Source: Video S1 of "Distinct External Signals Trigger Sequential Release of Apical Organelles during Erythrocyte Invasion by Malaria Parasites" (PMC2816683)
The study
The authors use time-lapse microscopy and flow cytometry on Plasmodium falciparum (strain 3D7) to study calcium inside merozoites, the stage that invades red blood cells, and what controls secretion from their apical organelles (micronemes and rhoptries).

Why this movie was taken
It is the transmitted-light (DIC) view of a live recording. Late-stage schizonts (infected red cells containing developing merozoites) were purified, loaded with the calcium indicator Fluo-4AM and mixed with uninfected human erythrocytes in complete RPMI medium in a Dvorak chamber; no drug was added. DIC and fluorescence were acquired together on a Zeiss LSM510 confocal with a temperature-controlled stage (63x, 1.4 NA lens, low-power 488 nm excitation). This file is a single grey DIC panel, so calcium is not visible here; fluorescence and merged views are separate videos. Images were taken every 2 s; the file has 115 frames. No clock or scale bar is seen in the frames supplied.

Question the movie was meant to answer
What do the schizonts, any merozoites and the surrounding erythrocytes do over time, and do parasites and erythrocytes interact?

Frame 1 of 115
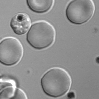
A single mature *P. falciparum* schizont sits among uninfected erythrocytes, apparently close to releasing its merozoites. Over about two days the parasite has digested most of its host's haemoglobin and divided into daughter merozoites. The waste haem is locked into one compact haemozoin crystal, the dense dark body near the cell's edge, and the lumpy, refractile content around it fits tightly packed merozoites. The infected cell is rounded and narrower than its neighbours, and its boundary is unbroken, so egress has not happened.

In other work, proteases help break down the vacuole and host membranes, and the freed merozoites, barely motile in suspension, must find a red cell within minutes. Each attaches, turns its apical end to the membrane, and secretes adhesins from micronemes and then rhoptry proteins that build the moving junction through which it enters. Calcium is thought to trigger this secretion; the experiment asks when and how, though DIC reports only behaviour.

Most erythrocytes are smooth and rounded, with no visible parasite. The exception is the bright, folded profile at the field corner, which overlaps another cell; the paired Fluo-4 view shows weak dye there, so it may have come with the loaded schizonts. One smooth erythrocyte abuts the schizont, so released merozoites would have a target immediately at hand. The isolated dark bodies elsewhere are possibly haemozoin left by schizonts that ruptured earlier.

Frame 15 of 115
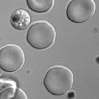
The schizont is still intact but is probably being permeabilised, seconds from egress. By 28 s its slightly angular outline has become a smooth circle, and separate bright grains, probably individual merozoites, stand out inside. The paired Fluo-4 view supports this: the schizont's signal stays steady for 26 s, then rises by about half and saturates the detector in this same frame. In other work, such a flash occurs about 1–10 s before egress and needs external calcium, so it is read as calcium entering through newly made pores in the host membrane (PMC3564835). In DIC alone the rounding could be loss of the host cytoskeleton's restraint, or partly a tilt or focus change, since the haemozoin has also blurred. The cell's width has barely changed, so I would not call this swelling.

Earlier, the haemozoin moved from the cell's top edge to its side while the surrounding contents also rearranged, which fits the whole cell rolling rather than the crystal being transported. The schizont has also separated from the adjoining erythrocyte, leaving a narrow gap. The erythrocytes drift and change contour slightly, but no free merozoite, attachment or invasion is visible.

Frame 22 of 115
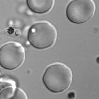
The schizont has ruptured, and its merozoites are already reaching new erythrocytes. By 30 s the host cell's edge faded to a thin outline and the merozoites within became sharply distinct, as happens in other work when the vacuole membrane ruptures and the host membrane becomes porous (PMC8167364). The paired Fluo-4 view agrees: the schizont loses at least five-sixths of its dye signal in that 2 s step, so its soluble contents, probably haemoglobin included, escaped before the parasites did.

The merozoites stayed corralled for at least 2 s. One then left first, at 34 s, on the side of the adjoining erythrocyte and reached its margin, and the rest scattered over about 6 s. That speed suggests release of stored pressure or membrane tension, as other work proposes, rather than swimming. The earlier rounding therefore looks like a real prelude to egress.

The haemozoin remains beside a small round body, perhaps residual parasite material or a membrane vesicle; it resembles the isolated dark bodies, supporting their origin in earlier ruptures.

Merozoites now lie against the two nearest erythrocytes, and one overlaps the adjoining cell's face. It arrived within about 2 s, so it is probably on the surface, not inside. Neither clear deformation nor entry is visible, and DIC cannot show whether adhesin secretion has begun.

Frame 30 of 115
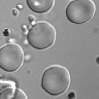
The merozoites are sampling erythrocyte surfaces, but most early contacts are brief. Over about 16 s, the one on the adjoining cell's face shifted position between frames and then left that face clear, so it had not entered. Those on the lower-left erythrocyte likewise crossed its margin and came off. Such easily reversed contact fits weak initial binding, before apical secretion builds a tight junction, though some merozoites may simply have drifted above or below the cells.

Several merozoites now gather at the adjoining cell's margin, and another overlies the upper erythrocyte. Their changing directions suggest diffusion and local flow more than directed swimming. The cells show no convincing indentation: the distant, untouched erythrocyte changes contour as much, so small shape changes are not evidence of invasion.

The haemozoin now stands alone. The small round body I called possible residual material has moved off among the merozoites, and may itself be a merozoite.

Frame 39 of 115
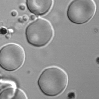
The merozoites are still sampling erythrocytes, but one contact may be tightening. About four lined up along the adjoining erythrocyte's upper margin within 6–10 s, then the file shifted toward the upper erythrocyte and its trailing members came away, so most are still only weakly held. Where the leading end lay, the host margin showed a small notch, and now both erythrocytes taper to a meeting point with a bright spot in the gap, probably a merozoite bridging them. This local, two-sided tenting is more suggestive than the general contour changes I discounted earlier, and it fits adhesion pulling on the membrane. Yet the cells have also drifted together, and the point is only newly formed, so direct cell-to-cell sticking remains possible.

The lower-left erythrocyte was touched again, but its visitor left within seconds; two merozoites now sit beside the haemozoin. The pale patch on the adjoining cell's face could be a merozoite out of focus. No entry is visible.

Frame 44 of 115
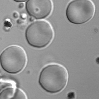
One merozoite has now held its place on the upper erythrocyte's face for at least 6 s. A ring-like body sharpened there while the cell shifted slightly, and it travelled with the cell, unlike the earlier visitors that slid off. That suggests firmer attachment, perhaps with apical adhesins engaged. It could be on the surface or starting to enter: its apparent shrinkage in the last 2 s may be reorientation or a focal change, and no pit or narrowing at an entry point is visible.

A second merozoite stays wedged beside the contact between the two erythrocytes. The upper cell's margin briefly curved around it, then largely relaxed within 2 s, so this was at most a transient deformation. The tenting I noted earlier also relaxed into a broad contact with no merozoite visible in it, weakening my bridging interpretation.

The adjoining cell's pale patch faded, and a bright body on its margin left within seconds. The tumbling haemozoin drifted toward the merozoites too, so flow still contributes to these encounters.

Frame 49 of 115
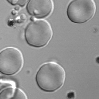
The upper erythrocyte is holding its merozoite through repeated changes of orientation, so attachment looks firmer while entry remains unproven. The ring-like body fades, then returns as a bright, elongated profile nearer the cell's lower-left margin, now at least 16 s after it was first held there. The neighbouring membrane looks flattened or folded, possibly through adhesive pulling and wrapping before apical alignment; tilt or focus could produce part of this, and no entry pit is resolved.

The merozoite wedged between the two cells also stays put for these 10 s. Another arrives beside it, briefly overlaps the adjoining cell's face, then returns to the gap, so weak and persistent contacts coexist.

A further erythrocyte, partly in view above the merozoites, develops a pronounced notch and lobes, with a body over its face. Parasite-induced deformation is plausible, but its hidden portion prevents attribution. Meanwhile, a defocused body, possibly a merozoite, reaches the lower erythrocyte; that cell was already angular, so its corners need not reflect contact.

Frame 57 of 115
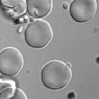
The lower erythrocyte has now caught a merozoite, probably the blurred body I was unsure about. It came into focus clear of the cell, so the first meeting did not hold. It then touched the margin and travelled about an eighth of the way round it in roughly 6 s while the cell itself drifted. It now straddles the edge, beside a slight dip 2 s earlier. This fits rolling on weak, renewable bonds before apical alignment; the overlap could be entry, but more likely the parasite lies partly above or below the rim.

The upper erythrocyte still holds its merozoite, now for about 32 s, as a comma-like profile with no resolved entry pit. The wedged merozoite also persists, while others and the haemozoin keep rearranging beside it, and another reaches the distant erythrocyte's vicinity.

The notched erythrocyte suddenly swings into view, strongly folded, with at least two merozoites against or over it. Adhesive pulling is plausible, but tilting or tumbling could also produce this.

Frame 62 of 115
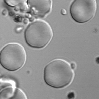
The upper erythrocyte is now buckling while merozoites gather on it, the strongest host response so far. Its lower-right margin was still smooth about 6 s ago, then flattened, and within 4 s became angular and scalloped. The merozoite held there for about 40 s changed from a comma to a compact bright body before others crowded over it. Adhesion may be stressing the membrane skeleton. In other work, hosts deform strongly before entry and crenate after it, but no entry is resolved here, and pressure from the folded neighbour could contribute. The untouched lower-left cell also flattens slightly, but far less.

The lower erythrocyte's merozoite has swung back outside the rim, so its earlier overlap was not entry. It has stayed attached for these 10 s as the cell drifts, seated in a shallow dip that fits local adhesive wrapping.

By contrast, the merozoite near the distant erythrocyte tumbles beside it without touching, a gap still separating them, and the wedged one stays put.

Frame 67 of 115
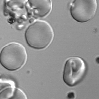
The lower erythrocyte has collapsed around its attached merozoite, now the clearest host response in the movie. After about 8 s in its dip, with the host still round, the parasite stayed almost in place while the far side of the cell swung in. Within 2 s the host was a narrow, folded profile; 2 s later it had reopened partly, with the merozoite in a crease on its face. Tilting probably explains some of the narrowing, but not the deep fold centred on the parasite. In other work, strong deformation of this kind is commoner before successful than failed entry, and blocking the parasite's actin motor with cytochalasin D largely abolishes it (PMC4344246), so adhesin binding and the motor probably act together here. It may also help bring the apex to the membrane. The merozoite could merely be enfolded, so I would not call it entry.

The upper erythrocyte smoothed within 2 s despite its crowd, but a kink then returned on its lower margin near the contact with the adjoining cell, so its strain waxes and wanes. The distant erythrocyte's merozoite, after tumbling nearby, has reached the margin and now overlaps it.

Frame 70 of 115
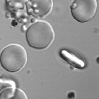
The lower erythrocyte has flipped onto its edge with its merozoite still bound, and its outline shows that the parasite has not fully entered. The cell stayed creased and angular for about 4 s while it turned, then within 2 s appeared as a smooth, narrow rod. Its length is about an erythrocyte's diameter, as expected of a disc seen edge-on, so the deep fold has probably relaxed. A small body, very likely the merozoite, projects from one broad face. Attachment has therefore outlasted both the deformation and the tumble, which may have been driven by the membrane's recoil, though flow could contribute. Part of the body could be sunk into the membrane, and a moving junction cannot be seen. Tilt probably explains more of the earlier narrowing than I allowed.

The distant erythrocyte's merozoite briefly sat outside the rim, then overlapped it again, so it is held but not inside. Another merozoite has just touched the adjoining cell, while the wedged one persists.

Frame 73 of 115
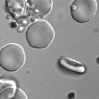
The lower erythrocyte keeps rolling, and its merozoite stays with it although it no longer projects from the outline. The projection shrank over 2–4 s and was gone from the profile by 4–6 s, as the host turned from edge-on to show a dimpled face. In the paired Fluo-4 view the parasite's labelled spot persists throughout and by now lies over the middle of the cell, so it has not detached. In other work, entry through the moving junction takes about 10 s on average (PMC4344246), and it could have begun here; but the turn alone would also carry a surface-bound merozoite into the outline, so the change does not show entry. The smooth outline and visible dimple suggest that the membrane skeleton has largely recovered its disc shape, with no sign yet of crenation.

The distant erythrocyte's merozoite remains at the rim in much the same place. By contrast, the adjoining cell's latest visitor lifted off within about 6 s, another brief, reversible contact. The wedged merozoite still holds, while the folded erythrocyte and the merozoites around it keep rearranging.

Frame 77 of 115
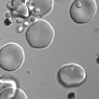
The lower erythrocyte is unrolling toward face-on, and its merozoite comes back into view as a small body within the outline, still carrying the dye in the paired Fluo-4 view. The body emerges 2 s into the turn and keeps nearly the same place near the upper rim as the disc opens over the next 6 s. It is fainter than the free merozoites, which would fit a parasite partly or wholly internalised, but it could also be on the far surface, viewed through the cell; no entry pit or junction is resolved. The creases that crossed the host's face fade, leaving a slightly angular margin, so the membrane is relaxing, without crenation.

The distant erythrocyte's merozoite has moved from the rim onto the face within about 4–6 s, now an oval body entirely inside the outline. Because it shifted relative to its host, rolling or reorientation on the surface is more likely than firm attachment or completed entry. The wedged merozoite still causes no visible host response.

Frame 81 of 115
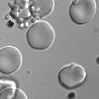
The lower erythrocyte still holds its merozoite, and as the disc opens further the parasite comes into profile at the rim. Over 8 s the faint body moved from just inside the outline to a notch in the margin, with a small peak bulging outward. This fits a parasite seated in a membrane pit, perhaps partway through entry; a newly enclosed one just beneath the membrane could raise the same bump, and no junction is resolved. The host's strong folding ended about 20 s ago, and in other work entry follows deformation within seconds and lasts about 10 s (PMC4344246), so entry under way or just finished would be on schedule.

The distant erythrocyte's merozoite stayed on the face for about 6 s, changing shape and brightness, then within 2 s was back at the rim, beside a hooked indentation. Such quick travel supports rolling on the outer surface, while the hook may be local wrapping.

The folded erythrocyte abruptly broke into rounded lobes in the last 2 s, with merozoites clustered around it. Adhesive pulling is plausible, but one frame cannot separate it from tumbling or early crenation. The adjoining cell stays smooth beside its wedged merozoite.

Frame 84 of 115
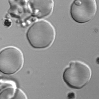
The lower erythrocyte now carries its merozoite around as a fixed part of itself, which argues for a tighter bond than rolling, though not yet for completed entry. Over these 6 s the cell opened to a nearly round disc and turned slightly, with the parasite's notch and the corner on the opposite margin shifting in the same rotational direction. The parasite looked briefly set inside the rim, then a crease ran from it toward the cell's centre and faded within 2 s, leaving a sharp step in the margin. Probably the merozoite sits in a membrane pit that locally strains the host; partial entry or wrapping would both look like this.

The distant erythrocyte's merozoite again appears as an oval just inside an unbroken margin. It has barely shifted, so tilting or relaxation of the hook could explain the change.

The folded erythrocyte's lobes have merged into a broader outline with sharp corners, which could be residual folding or early crenation. Merozoites still crowd its edge. The upper cell also deforms again, its margin pulled in beside its merozoites and then flattened within 2 s.

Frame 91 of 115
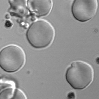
The lower erythrocyte's merozoite now appears more deeply seated, the best sign so far of possible entry. For the first 6 s it occupied an open step in the margin; over the last 4 s it became a small rounded body mostly within the outline, and the step shrank to a shallow dip as the rim rounded over it. That would fit a parasite sinking through its junction while the membrane closes behind it, but a slight roll of the host could also bring a surface-bound merozoite over its face. About 20 s after it first appeared as a notch, no sealed pore is visible. The host's other margin stays angular, without the spikes of crenation.

The upper erythrocyte's face clears within about 6 s as its merozoites shift to the rim facing the folded cell, where the paired Fluo-4 view keeps a labelled cluster; whether any has entered cannot be seen. The distant erythrocyte's merozoite shifted along its host and left view within 10 s, while the cell barely moved, so rolling with the surface or continued sampling is likelier than entry; its fate is unknown. Beside the adjoining cell, one merozoite edged to the margin while the wedged one persisted, still without deforming the host.

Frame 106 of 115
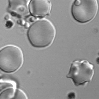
The lower erythrocyte is now crenating, the strongest evidence yet that its merozoite has gone beyond surface adhesion. For about 10 s the parasite lay just inside the rim, which rounded over it. The margin then became uneven from about 192 s, projections had formed by 202 s, and by now spikes cover a cell whose profile is nearly a fifth smaller than 20 s ago. This begins about a minute after the folding ended. In other work, echinocytosis starts 31–38 s after entry is complete, and entry itself lasts about 10 s (PMC4344246), so the timing fits entry finished around 155–170 s. Its cause is debated: osmotic imbalance after rhoptry discharge, or rhoptry material inserted in the membrane. It also occurs when entry is blocked. The parasite briefly bulged at a corner, still labelled in the paired Fluo-4 view, before the spikes obscured it, so invasion is likely, but sealing is not seen.

The upper erythrocyte turns angular and grows fine bumps along its lower margin over the same seconds, probably early crenation. On the folded erythrocyte a labelled body sits within a clear halo for the last 28 s; it could be in a pit or a vacuole. The adjoining and lower-left cells stay smooth, arguing against a field-wide osmotic or light effect.

A merozoite reappears on the distant erythrocyte, moving from rim to face and back, still mobile on the surface.

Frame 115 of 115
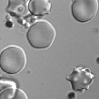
The lower erythrocyte's crenation matures and then holds, so this is a sustained change in its membrane and probably its volume, unlike the folds that relaxed within seconds. Within 6 s its spikes sharpen, and a second knob appears on the face, probably a spike seen end-on. For the last 12 s the pattern barely changes as the cell drifts. A small ring-like body becomes distinct under an arched stretch of the upper rim, but it is probably a looped spicule: in the paired Fluo-4 view it carries no label, whereas a faint spot remains near the upper-left knob, where the merozoite was last seen. That spot is less than half as bright as before spiking, perhaps from dye loss, lower calcium or a shift out of focus. Invasion remains likely but unproven.

The upper erythrocyte's lower margin becomes more scalloped, strengthening the case for crenation there. The adjoining cell is only slightly polygonal beside its persistent merozoite, and the lower-left cell stays smooth, so crenation remains selective.

The distant erythrocyte's merozoite slides off the face within about 4 s to the edge of view, and its host stays smooth, arguing against entry. The labelled body in its halo stays fixed on the folded cell, which makes that cell a second candidate for invasion, though its depth is unclear. DIC cannot show how calcium relates to these differing outcomes.

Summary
A mature schizont completes the blood-stage cycle by rupturing, and its merozoites then test nearby erythrocytes, with very different outcomes. The schizont rounds up at 28 s, in the same frame as a Fluo-4 flash in the paired fluorescence view; one merozoite leaves first at 34 s, and the rest have scattered by 42 s. Most early contacts reverse within seconds, consistent with weak initial binding. Firmer ones strain the host: the upper erythrocyte buckles at about 122 s and again later. The lower erythrocyte catches a merozoite at about 106 s, folds deeply around it at 130–136 s, then recovers its disc shape while keeping it. The parasite sits in a rim notch at 160 s and looks deeper by 180 s. From about 192 s the margin roughens, and by 210 s spikes cover a cell whose profile has shrunk by nearly a fifth; they persist to 228 s. In other work, adhesin binding and the parasite motor drive such folding, the moving junction carries entry, and rhoptry discharge leads to crenation, by osmotic imbalance or by material added to the membrane. Here, these mechanisms are inferred.

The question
The movie answers this partly. Egress is clear between frames 15 and 22, and parasites and erythrocytes plainly interact: contacts are brief in frames 22–39, and the lower erythrocyte deforms strongly around its attached merozoite in frames 66–69. Invasion of that cell is likely, from the seated parasite in frames 81–91 and sustained crenation in frames 98–115. The order also fits published timing, in which crenation begins 31–38 s after a roughly 10 s entry (PMC4344246). But no moving junction or membrane sealing is resolved, and parasites blocked from entering can also crenate hosts. The folded erythrocyte, which holds a labelled body in a clear halo from frame 92, and the upper erythrocyte, which is beginning to crenate, are weaker candidates. The distant cell's merozoite keeps moving over its host, and I saw no convincing entry. DIC cannot show calcium or secretion; the paired view shows one large flash, in the schizont just before rupture.

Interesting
1. The lower erythrocyte responds in two separated phases: folding at 130–136 s, relaxation, then crenation about a minute later. Mechanical strain and the later shrinkage may have different causes. I am confident of the sequence, less of the cause. Test by imaging membrane, cell volume and host calcium in 3D, comparing untreated parasites with ones whose junction formation or motor is blocked.

2. One merozoite stays wedged beside the adjoining erythrocyte from about 78 s to the end, yet that host hardly deforms. It may be misaligned, unable to secrete, or merely trapped. Persistence is fairly clear; the reason is a guess. Test with apical and secretion markers, and by moving such merozoites to fresh cells with optical tweezers.

3. The schizont rounds abruptly, without obvious swelling, as its Fluo-4 signal flashes, and loses most of its dye 2 s later while the merozoites are still held. In other work such a flash needs external calcium and is read as entry through pores in the host membrane (PMC3564835). Pore formation before mechanical rupture would explain the order, but this is one schizont at 2 s sampling. Test with faster imaging, a membrane-impermeant dye outside the cell, a membrane-skeleton label and protease inhibitors.

